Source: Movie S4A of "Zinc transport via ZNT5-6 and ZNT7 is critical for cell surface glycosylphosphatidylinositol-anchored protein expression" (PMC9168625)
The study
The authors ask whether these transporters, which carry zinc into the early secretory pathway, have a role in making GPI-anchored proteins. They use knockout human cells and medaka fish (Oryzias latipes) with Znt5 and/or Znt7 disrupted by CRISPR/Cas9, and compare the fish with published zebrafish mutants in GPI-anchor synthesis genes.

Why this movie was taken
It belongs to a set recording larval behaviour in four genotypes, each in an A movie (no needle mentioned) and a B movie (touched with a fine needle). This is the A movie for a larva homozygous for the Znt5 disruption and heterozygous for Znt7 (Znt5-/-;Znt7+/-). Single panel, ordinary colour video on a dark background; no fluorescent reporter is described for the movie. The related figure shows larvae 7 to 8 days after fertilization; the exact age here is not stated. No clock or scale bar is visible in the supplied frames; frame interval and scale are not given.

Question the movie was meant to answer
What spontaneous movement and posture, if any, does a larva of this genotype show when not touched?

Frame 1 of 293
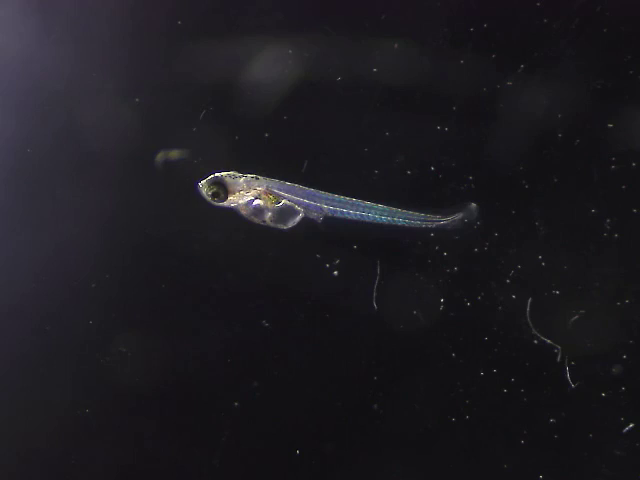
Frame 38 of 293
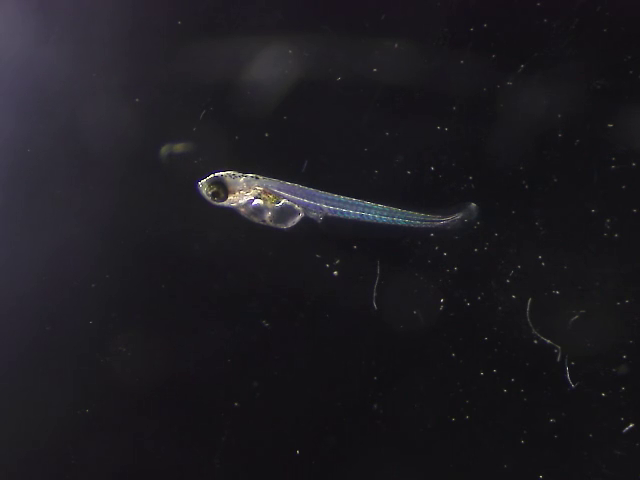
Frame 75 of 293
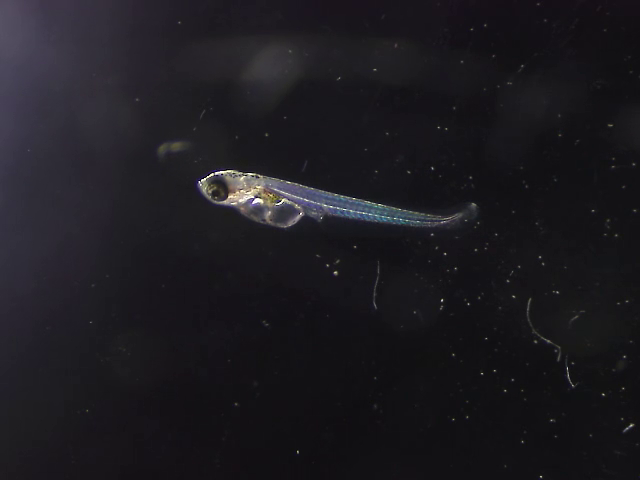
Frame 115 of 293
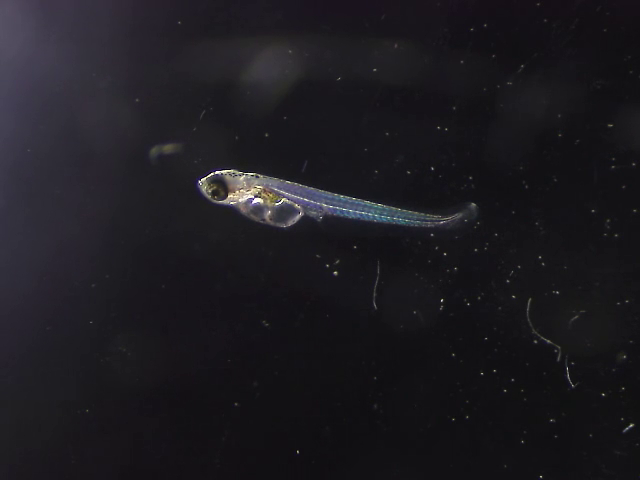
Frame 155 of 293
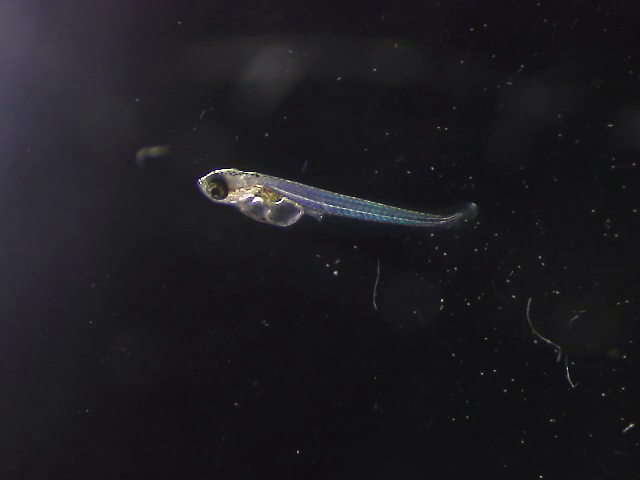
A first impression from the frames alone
Pectoral fin probably moves while the trunk is silent. Seen: a thin upright line behind the head comes and goes (clear near frames 83, 173, 230 and 271-288; absent or faint at 115 and 193), while the trunk outline stays fixed. A bright belly patch tends to dim when the line appears, as expected if a fin blade changes position. Inference: fin motor output is spared when axial output is not expressed, which argues against global paralysis and suggests a circuit-level difference. A shoulder or gill-cover movement remains possible.

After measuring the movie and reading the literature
"Motionless" mutant fish larva still moves a fin
In both movies of a medaka genotype (Znt5-/-;Znt7+/-) described as motionless, a pectoral fin flicks irregularly (25 of 74 and 8 of 80 distinct pictures) while no trunk movement is seen, so the larva is not completely paralysed.

First, what is missing. There is no fast close-up video, no nerve recording, no view from above of this genotype, and no more than two larvae. The normal swimming bend would point toward the camera in this side-lying fish, so trunk silence is limited only indirectly.

The paper describes medaka lacking Znt5 and carrying one working Znt7 copy as motionless and touch-insensitive, illustrated by stills (Figure 6). The first reader suspected that a pectoral fin moves. It does, in 2 of 2 movies.

The untouched movie holds about 74 distinct pictures among 293 frames. With the shoulder held in register, a slender blade appears behind the head, crosses the flank and is gone in the next picture. In 25 of 74 pictures it scores above every control position on the body. The on-off map is a single streak at the fin position. It does not follow lighting or the heart, which beats regularly, and only weakly follows the gill cover. In the touch movie the fish lies at another tilt and the streak recurs, tilted with it, in 8 secure pictures of 80. I read it as the near-side pectoral fin swinging out.

The trunk shows no dorsoventral bend above 0.07 pixels, and its lengthwise position shifts by under half a pixel, which leaves little room for large sideways bends in the pictures sampled. It is not strictly fixed: the whole body pivots stiffly about the tail, the head rising about six pixels. Head lift is faster in intervals that end in a stroke, but a simpler version of the test was weak, so whether strokes push the fish remains unproven.

Several results went against the first reader. The bright belly patch does not dim; it brightens slightly. Two of the late frames called clear are negative. Most important, in the one sibling that could be measured, the fin also moves while the trunk rests. A second sibling gave no clear fin excess because it drifted.

So the fin strokes argue against complete paralysis or death, and nothing wider. Fin-only beating is already known in zebrafish larvae and rises in low oxygen (PMC4097112). What is unusual is the missing trunk response, which the paper reports. Whether it comes from touch neurons, spinal circuits, trunk muscle or poor health is untested. The zebrafish pigu and pigk papers could not be read.

The useful message is small: for this genotype, 'motionless' should read 'no trunk movement seen; a fin still moves'. Repeated long recordings from above would decide whether spontaneous trunk swimming is truly lost.

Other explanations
1. Compression or repeated-picture artefact: <2%. Against: localised, same shape in about 25 pictures, recurs in S4B in a new orientation. 
2. Lighting change or glint from the slow pivot: 2%. For: the fish does pivot. Against: background r=-0.11; the line switches on and off between adjacent pictures while the pivot is slow. 
3. Gill cover or shoulder movement: 3%. For: weak positive correlation with the gill region (r=0.21). Against: gill region varies little (SD 0.7), and the streak lies behind it and crosses the trunk almost to the back. 
4. Heartbeat carried to the shoulder: <1%. Heart region rhythm 0.082 cycles per file frame (power 0.61, null 0.20); line has no significant rhythm and r=-0.06 with heart. 
5. Passive flapping in currents: 3%. Against: settled debris static to 0.22 px. For: one out-of-focus object near the head does drift across the field (supplied frames), so the water is not wholly still. 
6. Circuit-level sparing of fin over trunk output: about 15%, untested. Competing readings: loss of touch sensation plus rest, trunk muscle weakness, the bent-up tail, general ill health, low-oxygen fin beating.

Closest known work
Nearest opened: PMC4097112 (Hale 2014). Same: larval zebrafish fins can beat in bouts without the body axis, uncommon normally; low oxygen increases fin-only bouts; vhl mutants beat fins continuously. Differs: zebrafish, about 30 Hz alternating beats, not this mutant. Left as new: only that a larva of this medaka genotype, reported motionless, shows fin movement. 
PMC9168625 (opened): source paper, same movies, fins not discussed; touch insensitivity likened to zebrafish Pigu/Pigk mutants. 
PMC3281131, PMC6783269, PMC7607007: abstracts only; fin use with tail movements, fin-body synergy in climbing, and fin sensory innervation with a pectoral fin motor pool near the hindbrain neurons. 
The primary zebrafish pigu and pigk papers were not returned by search and not read, so a prior fin observation there is unchecked.

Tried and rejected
Stroke rhythm: none significant; only about one distinct picture per 4 file frames, so fast beating is aliased and no beat rate can be given. Heart and gill coupling: rejected. Belly patch dimming: came out opposite. Touch effect: fewer event pictures in S4B than S4A (10/80 against 26/74, Fisher p=0.001) and few after contact, but pictures are not independent and views and thresholds differ, so not claimed. First S4B crops missed the shoulder, redone in a check. Head-lift test: three versions tried, strengths differ. S2A box measure gave fin 0.077 against trunk 0.062, i.e. no clear fin excess, with 4-6 px body drift, so S2A is not counted as support.

